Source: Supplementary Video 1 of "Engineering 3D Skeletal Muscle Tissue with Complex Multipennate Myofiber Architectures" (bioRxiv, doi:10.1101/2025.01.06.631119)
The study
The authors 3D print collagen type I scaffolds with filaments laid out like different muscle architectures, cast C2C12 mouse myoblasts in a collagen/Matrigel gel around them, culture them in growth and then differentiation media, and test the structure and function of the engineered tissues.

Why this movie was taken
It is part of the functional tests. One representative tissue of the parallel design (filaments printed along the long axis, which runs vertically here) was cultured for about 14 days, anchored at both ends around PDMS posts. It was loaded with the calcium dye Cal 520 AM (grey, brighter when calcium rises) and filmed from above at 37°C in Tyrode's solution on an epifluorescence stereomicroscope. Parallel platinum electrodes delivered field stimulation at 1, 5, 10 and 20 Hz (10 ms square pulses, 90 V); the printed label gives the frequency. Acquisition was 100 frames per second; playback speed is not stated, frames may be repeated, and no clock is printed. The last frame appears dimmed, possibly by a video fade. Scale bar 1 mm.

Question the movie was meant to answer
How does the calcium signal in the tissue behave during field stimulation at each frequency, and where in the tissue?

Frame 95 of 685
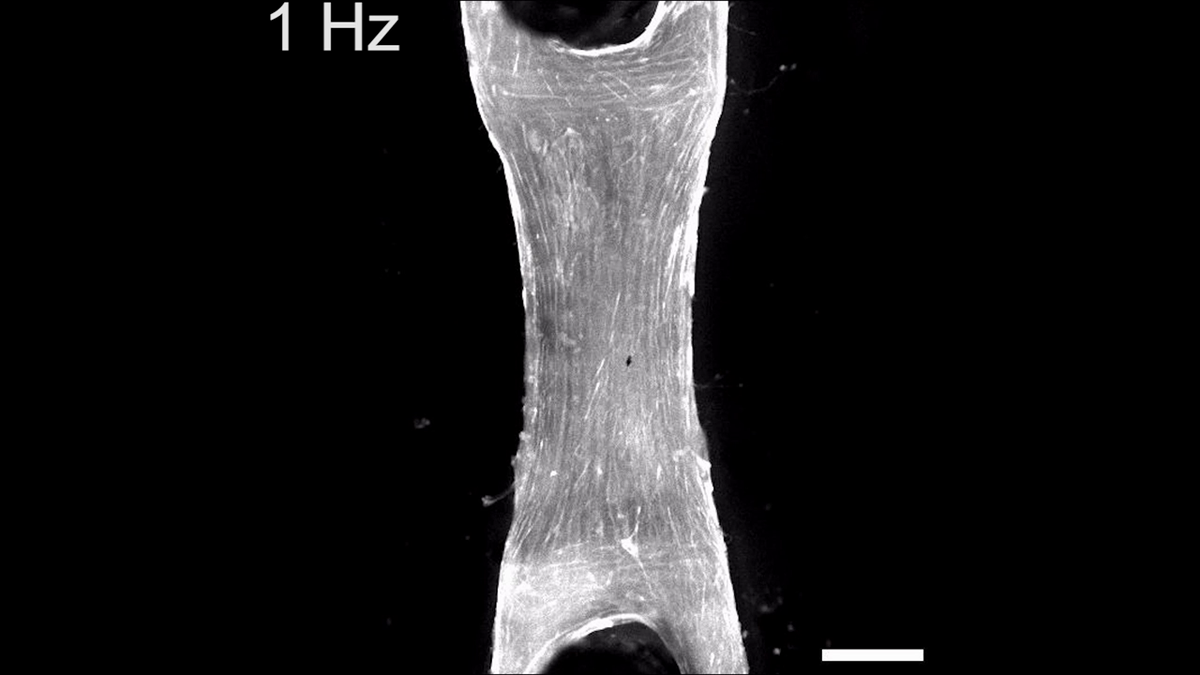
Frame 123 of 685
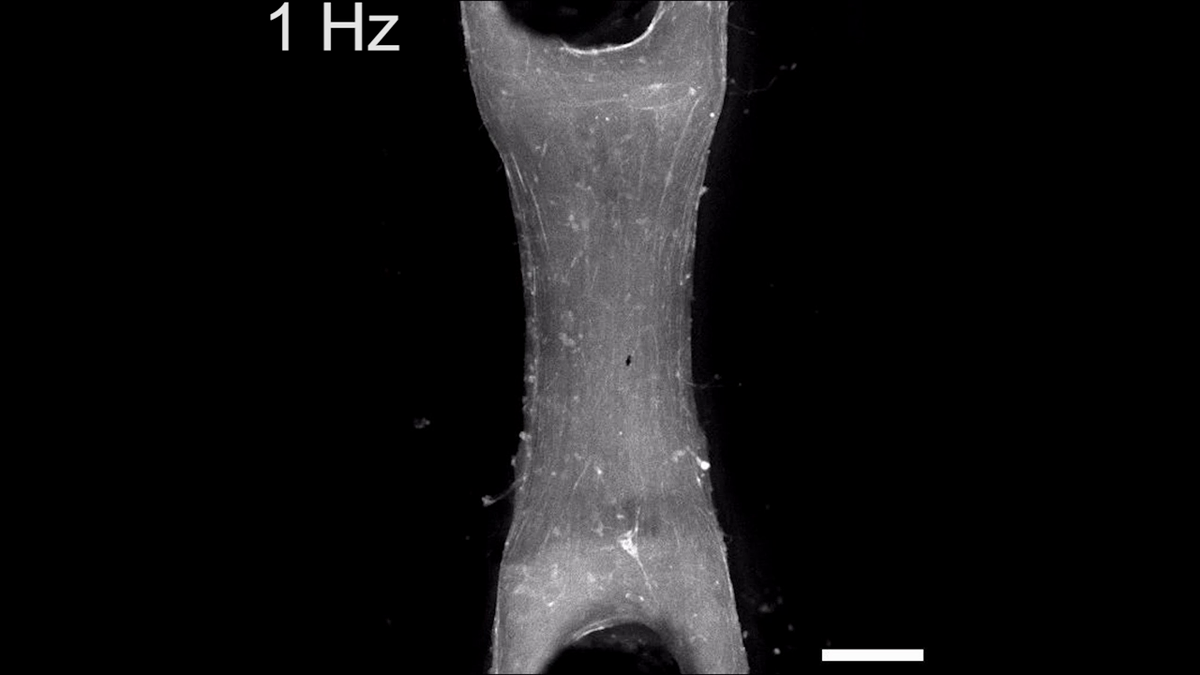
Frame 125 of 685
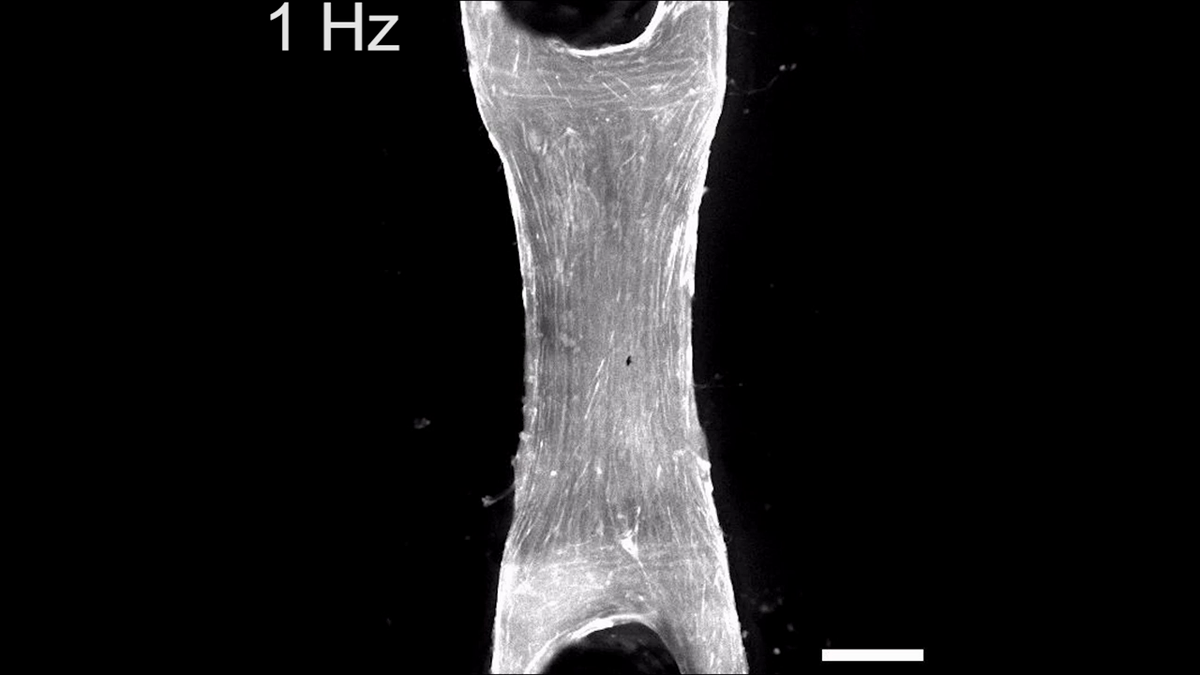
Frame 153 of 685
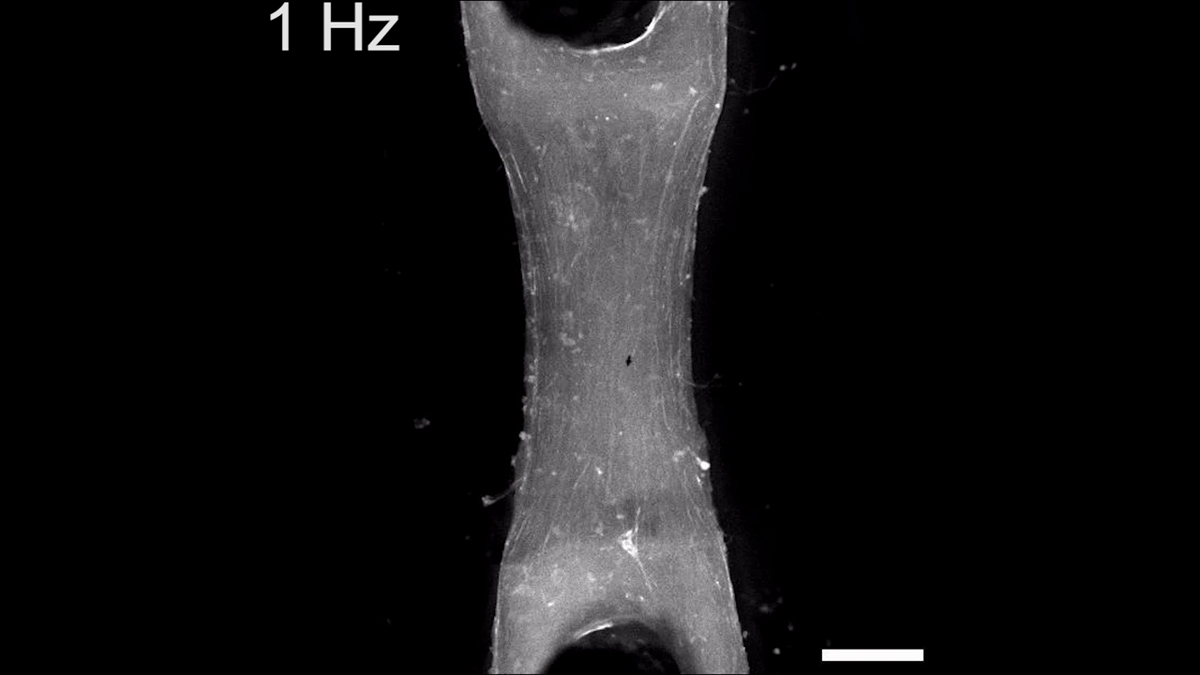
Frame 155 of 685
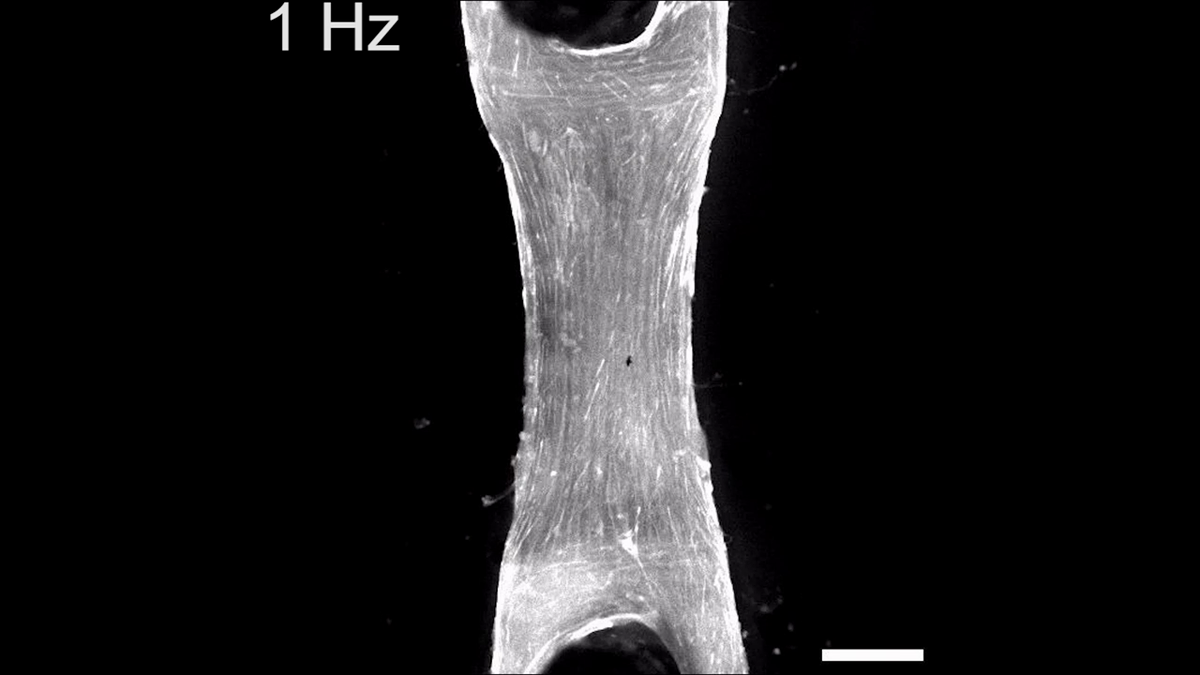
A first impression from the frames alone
A bundle over a millimetre long fires extra releases about 0.3 s after each 1 Hz pulse, and in several cycles repeats at about 3 Hz. Frame measurements: the bundle flares by itself nine to ten frames after all five 1 Hz pulses, and after several of them repeats at a similar interval until the next pulse. It is bright at frame 181 while most of the shaft is near baseline. Its strands light together. Established: skeletal myotubes can fire spontaneously. Unusual: the repeated delay, and the quiet for 18-20 frames before the 5 and 10 Hz trains, which suggests that preceding pulses sustain the activity. Inference: after-discharge, or a slow oscillator reset by the pulse, in coupled or branched myotubes. A mechanical trigger during relaxation is another option.

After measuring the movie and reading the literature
Muscle cells echo each pulse after a delay
In one lab-grown muscle paced once a second, a bundle of fibres about 1.5 mm long lights up again by itself about 0.3 s after all five visible pulses and often repeats at about 3 Hz, and scattered fibres in this and two other of five tissues (0.3 or 0.6 s) also release calcium at a consistent delay after the pulse; whether the pulse causes the bundle's repeats is likely but not proved.

Each 1 Hz field pulse makes the whole parallel tissue flash. About 0.3 s later one spindle-shaped bundle, 1.5 mm long, flashes by itself. This happens after 5 of 5 visible pulses, 8-10 frames later, and repeats in 4 of 4 complete cycles. In each of 12 flares 76-100% of its sub-blocks rise, against 0-3% in control frames. Frames are not frozen, and a dark spot in the tissue does not shift with the flares. The observation is confirmed.

The cause is not tested. The movie has no rest in its 1 Hz clip, no single pulse and no blocker. Within that limit, timing favours a run of firing started or restarted by the pulse. The delay to the first flare (8.8 frames) equals the interval between flares (9.1), the three scorable intervals across a pulse are longer (12, 12, 14), and the bundle is silent in two rest windows, both from other clips. A model reset by the pulse misses by 1.08 frames RMS and a free 9.9-frame clock by 1.47. The clock therefore fits worse but is not excluded.

Other fibres do something similar. With the bundle masked, 12% of blocks in the same tissue start a release 10 frames after the pulse. Predicting the delay from the other cycles works in 4 of 4 cycles for parallel, 4 of 4 for convergent (18 frames) and clearly in 3 of 4 for unipennate (8 frames). It works in only 1 of 4 for multipennate, and bipennate has almost no activity to score. Convergent is the clearest: almost quiet just before its first pulse, then a delayed wave after every pulse scored. Against a simple oscillator, a block's first delay does not predict its next interval. Quiet before trains is also not general: unipennate and multipennate rest windows overlap their between-pulse rates by one of two criteria, and one convergent window does so by the other.

The paper says many myotubes contract spontaneously and independently and synchronise only when stimulated. Its Fig S1D and S1E plot the second peaks, with no comment in the passages read. Fig 5J has a force shoulder near 0.4 s that may be related. Figs 1 and 7 show no calcium data.

Spontaneous synchronous firing of coupled or branched myotubes is known (PMC5095645). What remains new is the fixed delay after the pulse and its difference between tissues; no opened paper describes it, in a search limited to open text. That the bundle is one syncytium or coupled group is inference, as is the use of action potentials. Relaxation as a trigger is not excluded. Isolated pulses, varied intervals, and sodium-channel or myosin block would decide.

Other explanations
1. Free-running bundle, near 3:1 with the pulse, about 25%. For: a 9.9-frame clock fits 12 of 12 flares within 2.7 frames; a 10-frame clock gives delays this consistent in 28% of simulations. Against: worse fit; the 9.1-frame interval actually measured does so in only 1.3%; 3 of 3 scorable intervals across a pulse are longer; silent in 2 of 2 usable rest windows.
2. Independent spontaneous firing across the tissue (the paper's account). It holds for part of the activity: multipennate rest windows at 1.9-4.1% of blocks v 3.4% between pulses by the 8% criterion. It does not explain the peaks at fixed delay in parallel, unipennate and convergent tissue.
3. Mechanical trigger during relaxation, about 8%. For: the delay falls in force relaxation (Fig 5J). Against: no displacement at the one spot tracked; flares repeat without a global twitch. Not excluded: no myosin block.
4. Second or faulty stimulator pulse, under 3%: delays differ between tissues and only some fibres respond.
5. Motion, display scaling or frozen frames, under 2%.
6. Store-release wave without action potentials, under 5%: too synchronous.

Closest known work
Nearest data: the source preprint (opened). Second peaks are plotted in Fig S1D-E; between-pulse activity is called spontaneous and independent.
Nearest other paper: PMC5095645 (opened, passages): cultured rat myotubes fire spontaneous bursts, concurrent across a 0.8 mm array and spreading at 150-200 cm/s, read as coupled or branched myotubes. Same: synchronous firing of a myotube group. Differs: rat, 2D, no pulse-timed echo in the passages read.
PMC10640616 (opened, results section): C2C12 under light or electrical pulses at 0.5-2 Hz, six response classes. Differs: 'delayed' means seconds after the train starts; no extra release at fixed delay after each pulse.
PMC4337710 (opened, passages): human myobundles twitch spontaneously and follow stimuli; no echo in the passages read.
PMC4273590, PMC10604815 (abstracts only, not opened): spontaneous firing in denervated muscle and myotonic after-discharge, the same kind of hyperexcitability.
Left as new: the fixed delay between pulse and second release, its difference between tissues, and one millimetre-long unit repeating it all or none.

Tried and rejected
Frozen frames before first pulses: rejected. Motion: no shift at the one spot tracked. Bundle alone making the tissue peak: rejected, the peak remains with it masked.
Came out against or unclear: first delay does not predict next interval block by block (r -0.33 to 0), so a per-cell oscillator is not shown. The free clock is not excluded for the bundle. The multipennate peak, p 0.018 in a check, fails in 3 of 4 held-out cycles, so I dropped it. Rest is not quiet everywhere: unipennate 397-405 reads 5.1% by the 8% criterion, equal to between pulses, though in a dim clip and 0.2% by a noise-scaled criterion (v 0.6%); multipennate rest is similar to between pulses by 8% but 0.01-0.03% v 0.5% noise-scaled; convergent 253-261 gives 1.9% (8%) and 0.53% noise-scaled, the latter above its 0.42% between pulses, though the global train starts just after; parallel 395-409 gives 1.4% (fade included) and 0.6% v 5.1% and 1.2%. So 'near-silent at rest' is limited to the bundle in two windows and to the convergent tissue in three of four windows.
Not testable: travel along the bundle (67 ms steps), echoes at 5 Hz and above.

